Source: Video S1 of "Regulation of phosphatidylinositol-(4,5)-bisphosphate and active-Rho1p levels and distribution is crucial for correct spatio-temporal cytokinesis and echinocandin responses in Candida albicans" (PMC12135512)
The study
The authors use fluorescent protein tagging and live-cell confocal imaging to study the plasma membrane lipid PI(4,5)P2 in the yeast C. albicans. They use irs4 and inp51 deletion mutants; Inp51p is a PI(4,5)P2 5-phosphatase and Irs4p binds it. Earlier work found raised PI(4,5)P2 and abnormal PI(4,5)P2 patches in both mutants.

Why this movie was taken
It follows living mutant cells over time, with no drug mentioned. Green is CaPHx2-CaGFP, which binds PI(4,5)P2. Red, going by the matching Figure 1, is the septin Cdc10p (CDC10-CaRFP). A title card opens the file and names both mutants; which part shows which mutant is not stated (Figure 1 shows inp51). Cells were stuck to a glass-bottom dish in YPD medium on a heated stage. Figure 1 frames are 3 min apart; the movie's own interval is not confirmed. Many frames are repeats. No clock or scale bar is seen in the frames checked.

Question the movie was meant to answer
Where in the cells, and when relative to cell division, do PI(4,5)P2 patches appear?

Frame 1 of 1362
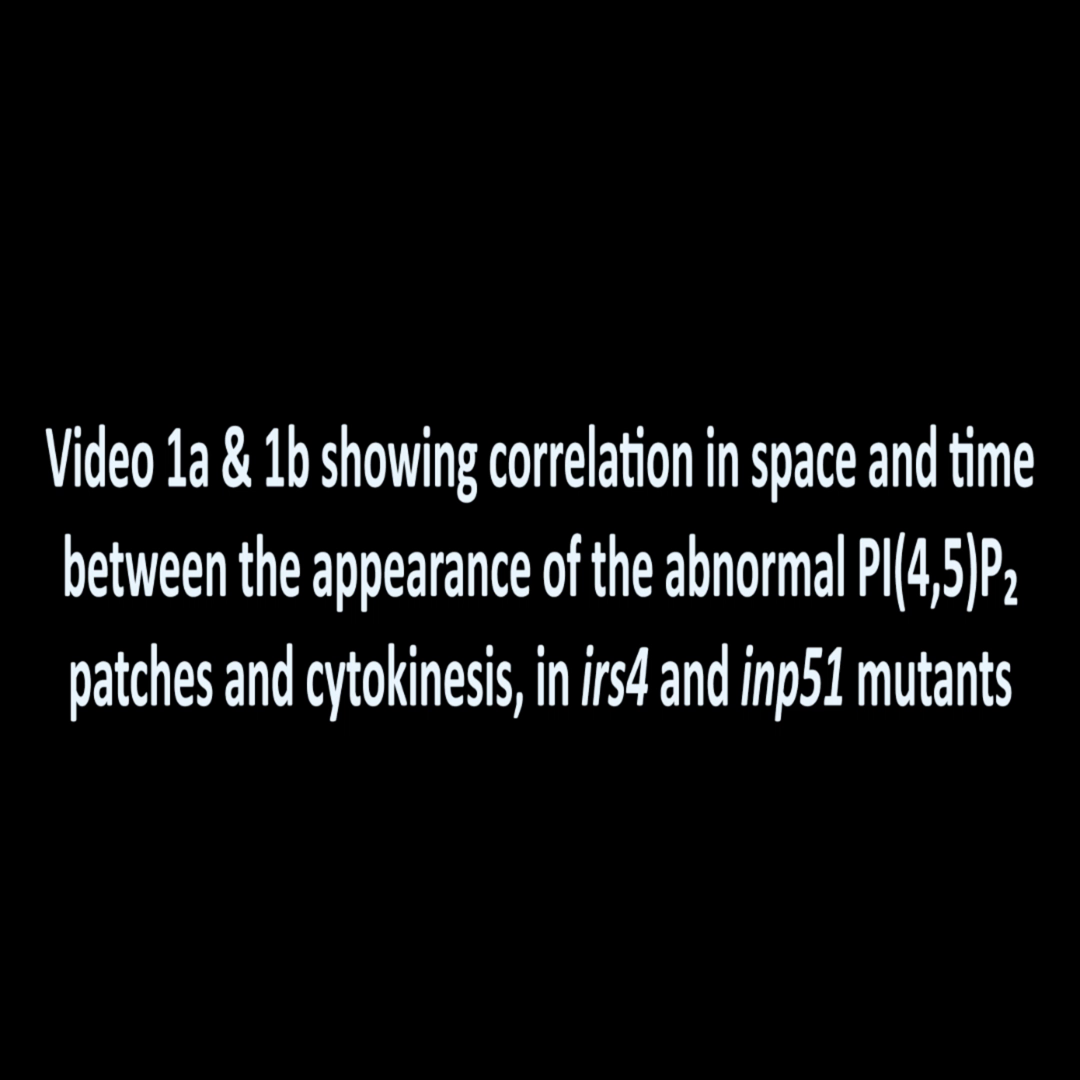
The system is the budding yeast form of *Candida albicans*, where a mother cell grows a daughter through a narrow neck and then separates from it. Septins, including Cdc10p, assemble at that neck. In budding yeasts generally, the septin collar splits into two rings as cytokinesis begins, and an actomyosin ring and new septum close the gap between them, so CDC10-CaRFP can serve as a clock for division as well as a landmark.

PI(4,5)P2 sits in the inner leaflet of the plasma membrane, where it recruits proteins that control actin, endocytosis, exocytosis and, in other yeasts, septin organisation. Kinases make it and 5-phosphatases such as Inp51p remove it, with Irs4p binding Inp51p and probably helping it act in the right place. Losing either protein should let the lipid build up, as earlier work found. The CaPHx2-CaGFP probe reports where accessible PI(4,5)P2 lies, so the test is whether patches arise at the neck, and before, during or after septin splitting.

No cells are visible yet, so their state is unknown. The title card names both mutants and asserts that patches correlate with cytokinesis in space and time, which is the authors' conclusion, still to be checked against the cells. Even a tight correlation would not show that cytokinesis causes the patches.

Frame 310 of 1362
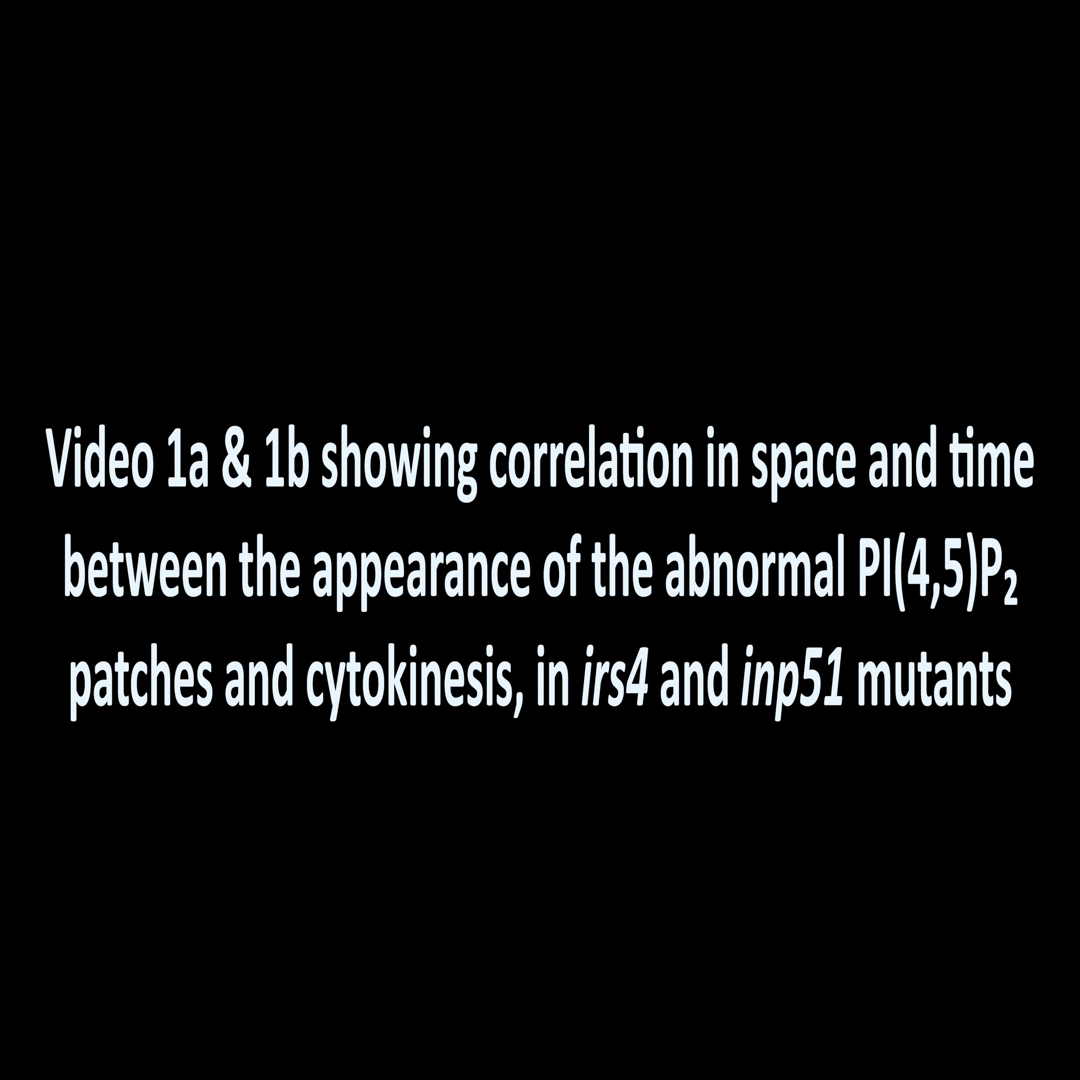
The mutant cells have still not been shown: the title card holds unchanged through this stretch, so there is no new evidence about PI(4,5)P2, septins or division. These frames are presentation time rather than time in the life of a cell, and they should not be counted when judging how long a patch takes to form or how it is timed against cytokinesis.

The question therefore stands as before. Once cells appear, the useful starting point will be a budded cell whose CDC10-CaRFP still marks a single, unsplit collar and whose CaPHx2-CaGFP lines the plasma membrane evenly. Only from such a baseline could a later patch be placed before, during or after septin splitting. A patch already present at the start would leave its time of origin unknown.

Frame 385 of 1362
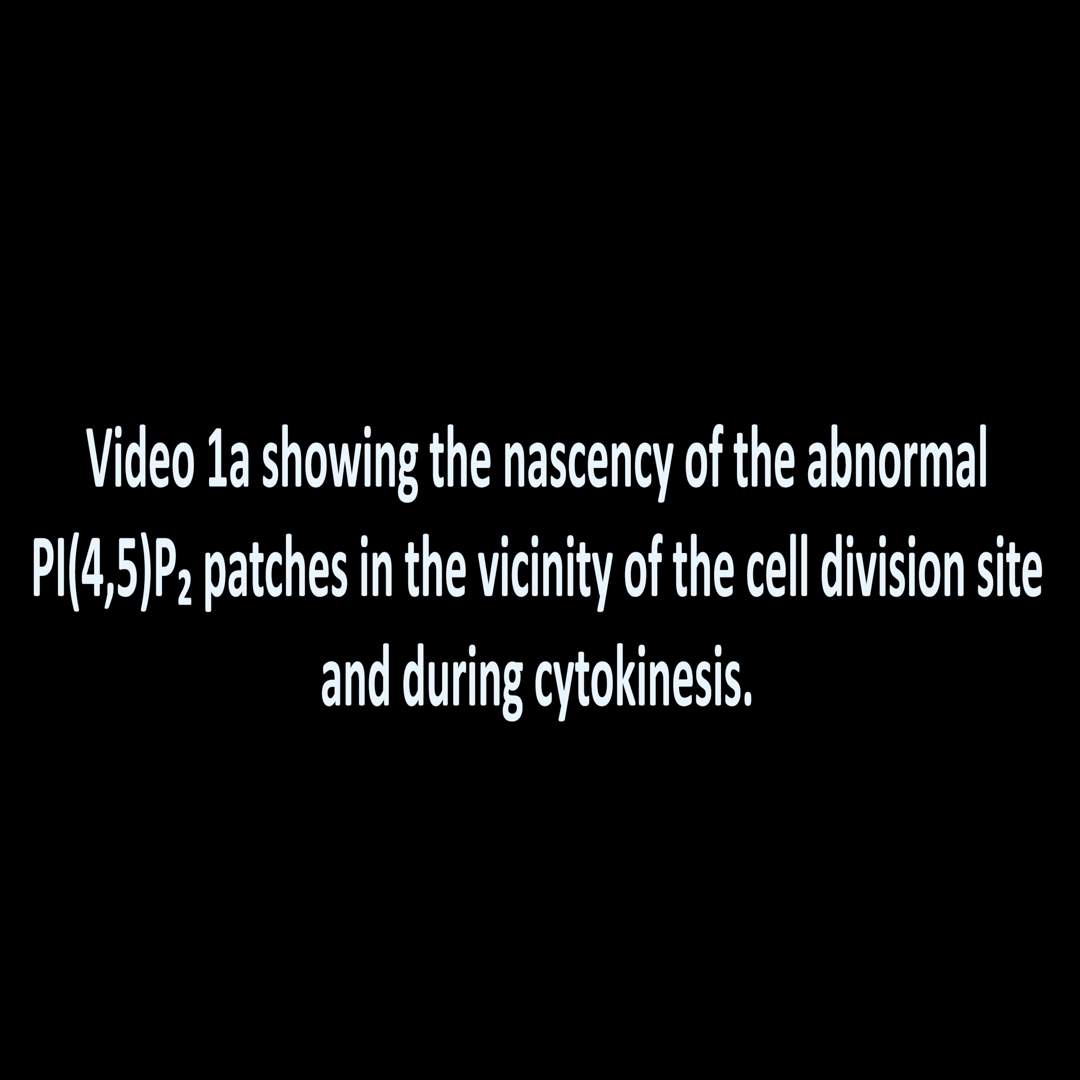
No mutant cell has appeared yet; a second card now introduces part 1a and sharpens the authors' claim: PI(4,5)P2 patches are born near the division site and during cytokinesis. It does not say whether the cells are *irs4* or *inp51*.

The wording makes two separate predictions. In space, CaPHx2-CaGFP should first concentrate on membrane close to the Cdc10p-marked neck, rather than at the bud tip or far side of the mother. In time, that should happen around septin splitting. If both hold, one possible reason is that division concentrates lipid supply there: in other yeasts, secretory vesicles and PI(4,5)P2-dependent proteins gather at the neck, so a cell short of phosphatase activity might fail to clear the lipid locally. Extra membrane folded in beside the growing septum could also brighten the probe without a higher lipid density, so brightness alone will not settle the mechanism.

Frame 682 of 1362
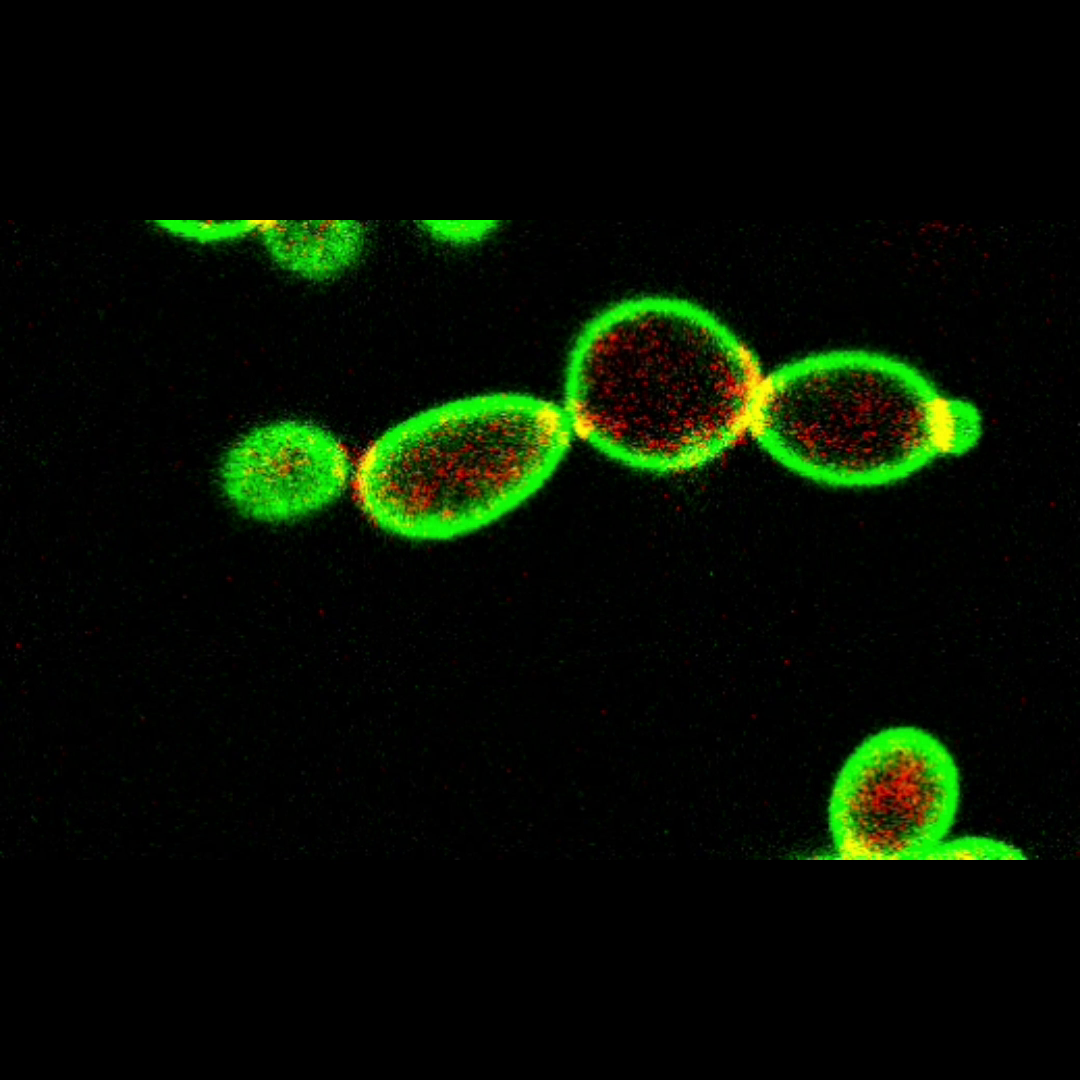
The mutant cells are now visible and actively budding. They form a chain of yeast cells at different division stages, still joined end to end. At one end an oval mother carries a small bud, and Cdc10p forms a single compact collar at its neck, the unsplit state expected well before cytokinesis. Between the elongated and round cells, Cdc10p instead lies on both sides of the junction, which fits septins that have split and are probably persisting after division.

CaPHx2-CaGFP lines most of the plasma membrane as a continuous rim, with no distinct inward patch, so PI(4,5)P2 looks broadly distributed here. The small-budded cell is therefore a useful baseline, though the rim is near saturation and could hide modest enrichment. The end cell looks filled, probably because the optical section grazes its surface, so that is not lipid accumulation.

Cdc10p also faintly overlaps the round cell's lower rim, possibly a new bud site. Patch timing remains untested.

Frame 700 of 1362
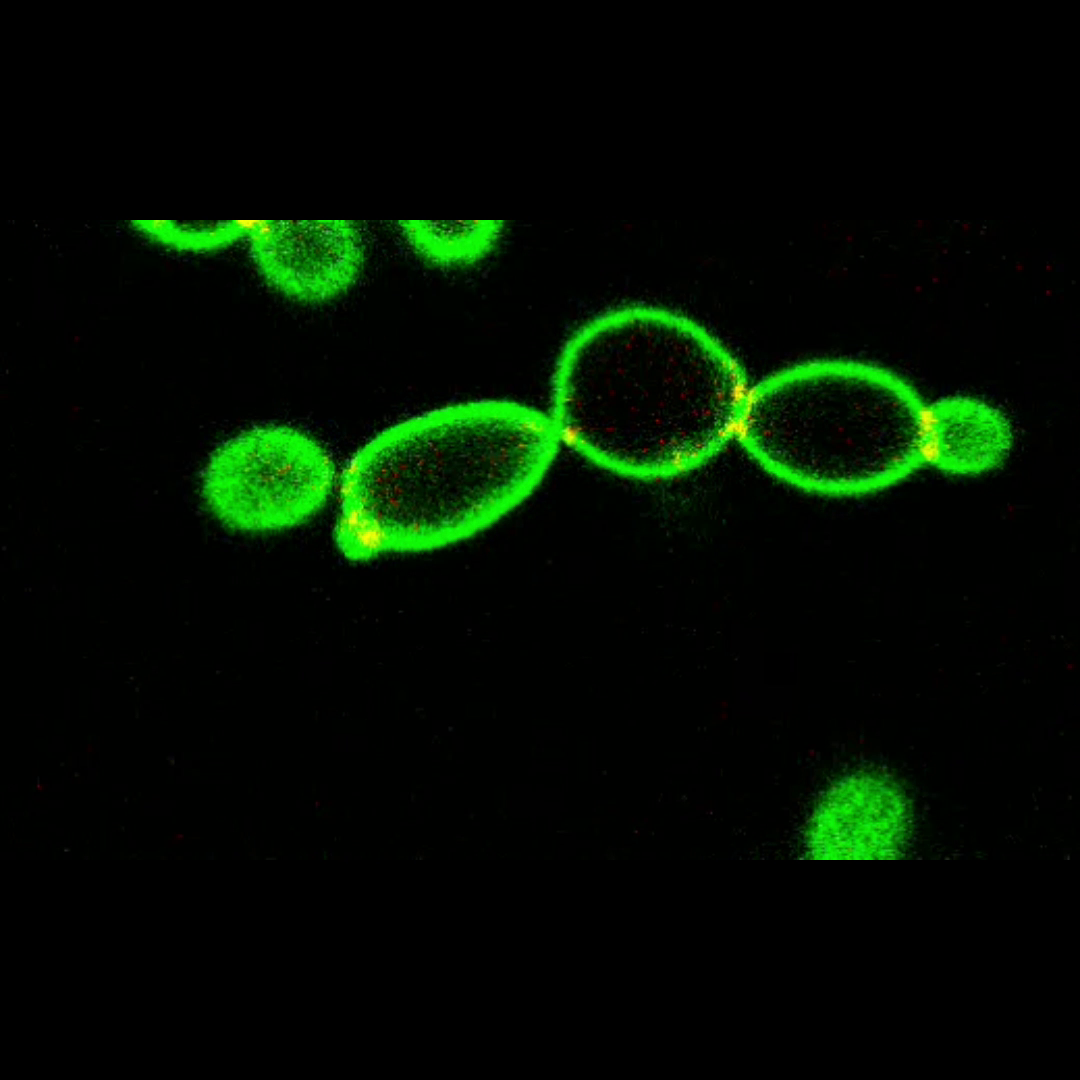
The chain has moved further into bud growth, with no cytokinesis visible yet. The oval mother's bud enlarges steadily, while Cdc10p at its neck resolves from a band into a spot on each side. These spots lie across the neck, so they are probably the two cut edges of one collar, not septins split along the mother-bud axis.

The elongated cell has started a new cycle: Cdc10p gathers at its pole, beside its junction with the end cell, and a small bud then pushes out there. That order fits septins marking the site before polarised secretion extends the membrane. Cdc10p also persists on the round cell's lower rim next to a faint CaPHx2-CaGFP haze, which suggests an out-of-focus bud.

Older junction septins fade, perhaps through disassembly, but Cdc10p signal drops everywhere, so bleaching could contribute.

CaPHx2-CaGFP follows the new bud surfaces without a distinct inward patch. Bud emergence and early growth therefore produce no obvious PI(4,5)P2 patch in this plane.

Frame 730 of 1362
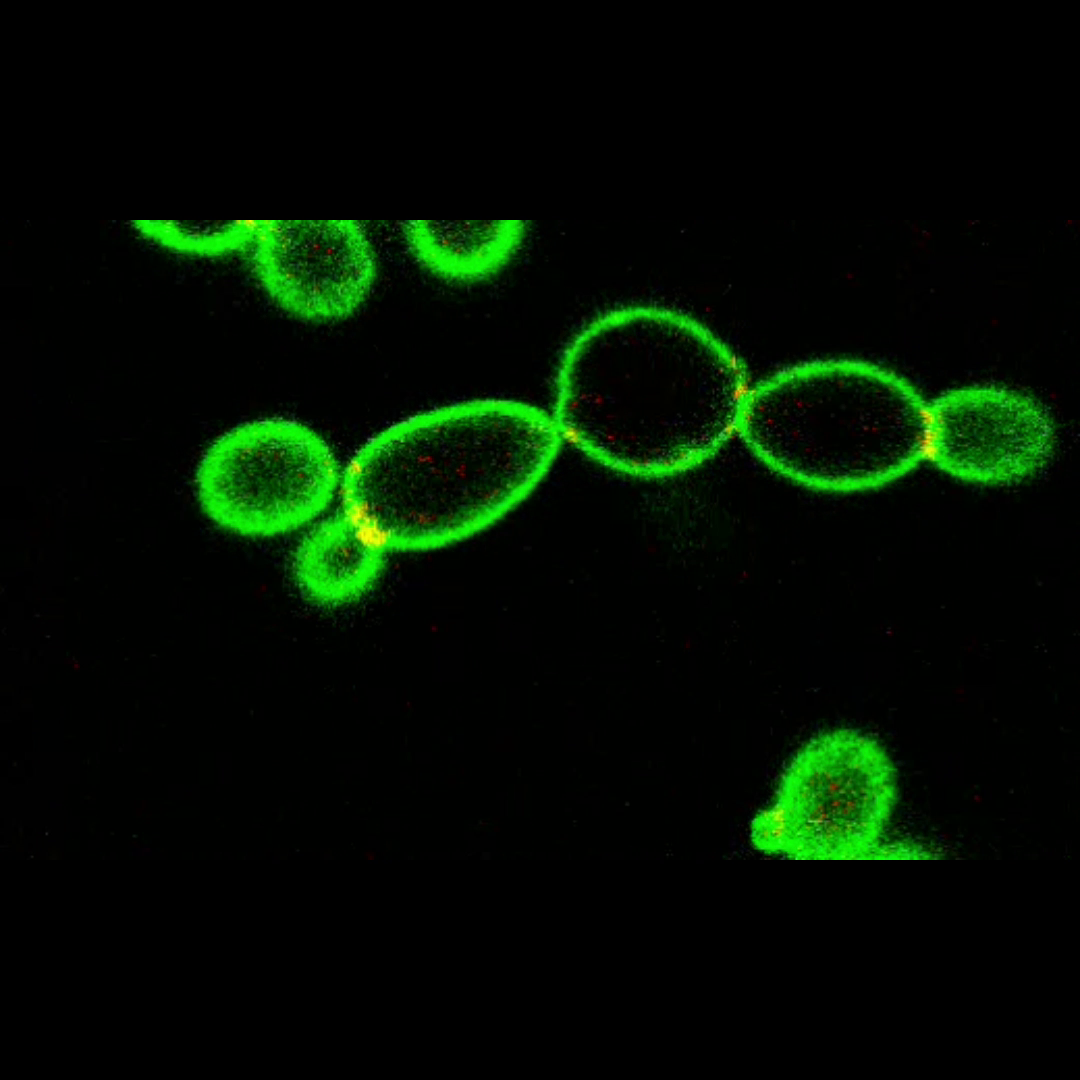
Both buds are still growing, and neither has reached cytokinesis. The elongated cell's bud swells from a nub into a small sphere with its own rim and interior, while the oval mother's bud lengthens. Each neck keeps its width, as expected if secretion adds membrane and wall to the bud while septins stabilise the neck.

Cdc10p stays concentrated at the new neck. On the oval mother it again reads as one band across the neck rather than two spots, supporting a single unsplit collar seen at slightly different depths. Septins at the old junction beside the round cell keep fading.

CaPHx2-CaGFP rims both expanding buds without an inward patch, so rapid membrane addition alone does not visibly produce one here. The young bud's thick rim could mean PI(4,5)P2 enrichment or just an oblique section. The end cell now shows a rim, confirming that its earlier filled look came from grazing its surface. The isolated cell's small bud, with Cdc10p at its neck, appears as that cell comes into focus, so its birth time is unknown.

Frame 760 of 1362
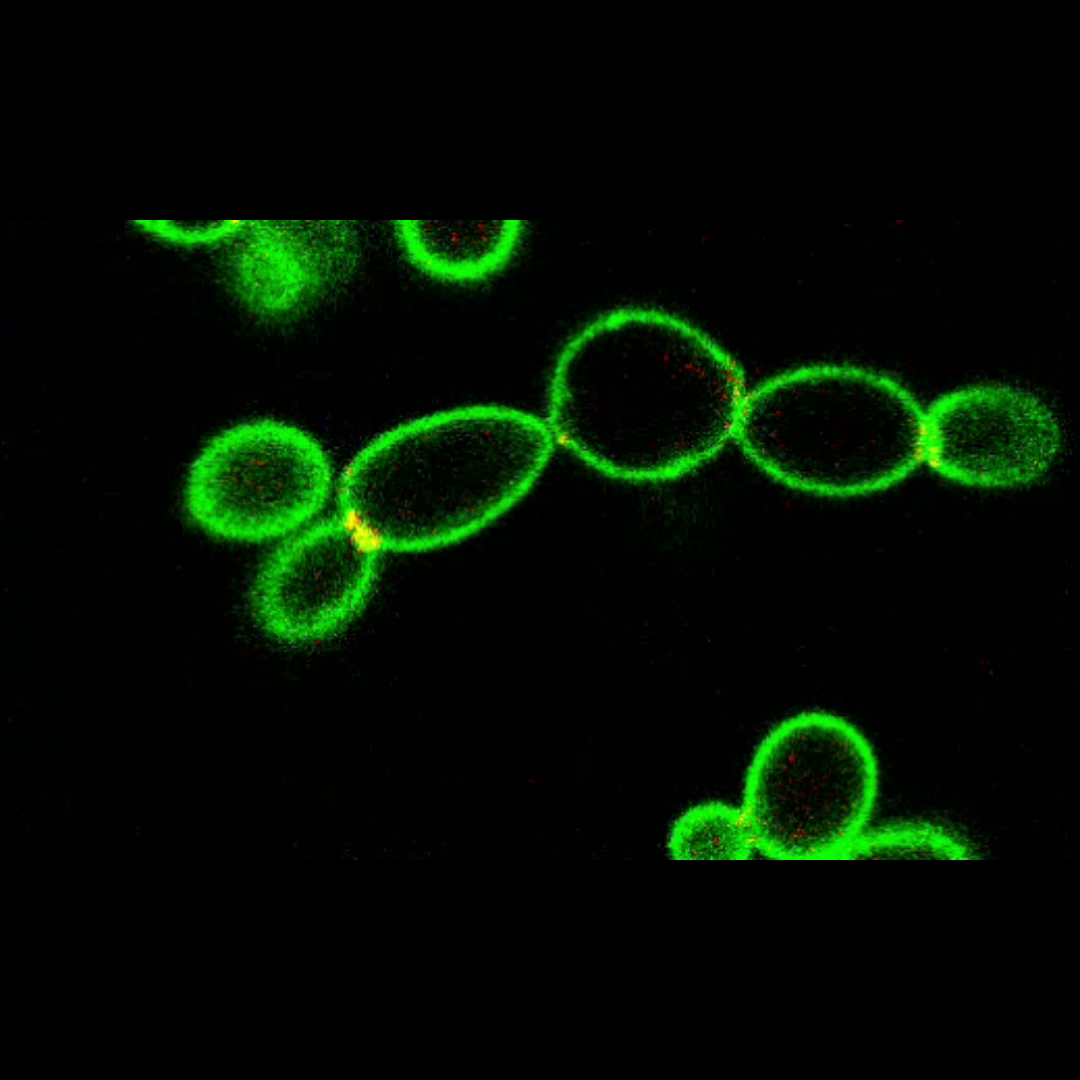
The oval mother is entering cytokinesis: its single Cdc10p collar splits into two rings. Cdc10p first stays one band, then broadens, and by the end forms two separate bands, one on the mother side and one on the daughter side, with little signal between. This is separation along the mother-bud axis, unlike the earlier spots across the neck, and the bud keeps its in-focus neck throughout. In *C. albicans*, septin rings duplicate at the onset of cytokinesis (PMC5797091). The bud's length fits this timing, since it rises only slightly and then stops about when the split begins. CaPHx2-CaGFP also spans more of the gap, which could be membrane starting to close the neck.

The elongated cell is at an earlier stage. Its bud lengthens by about half, from a sphere to an ovoid about the size of the end cell, while Cdc10p stays in one compact, strong collar. The isolated cell's bud also enlarges; its brief dimming is loss of focus, since it returns larger.

CaPHx2-CaGFP shows no inward patch in any bud, including the one whose septins have just split. A slight thickening on the round cell's rim, away from its junctions, appears only at the end, so it is just a candidate to follow.

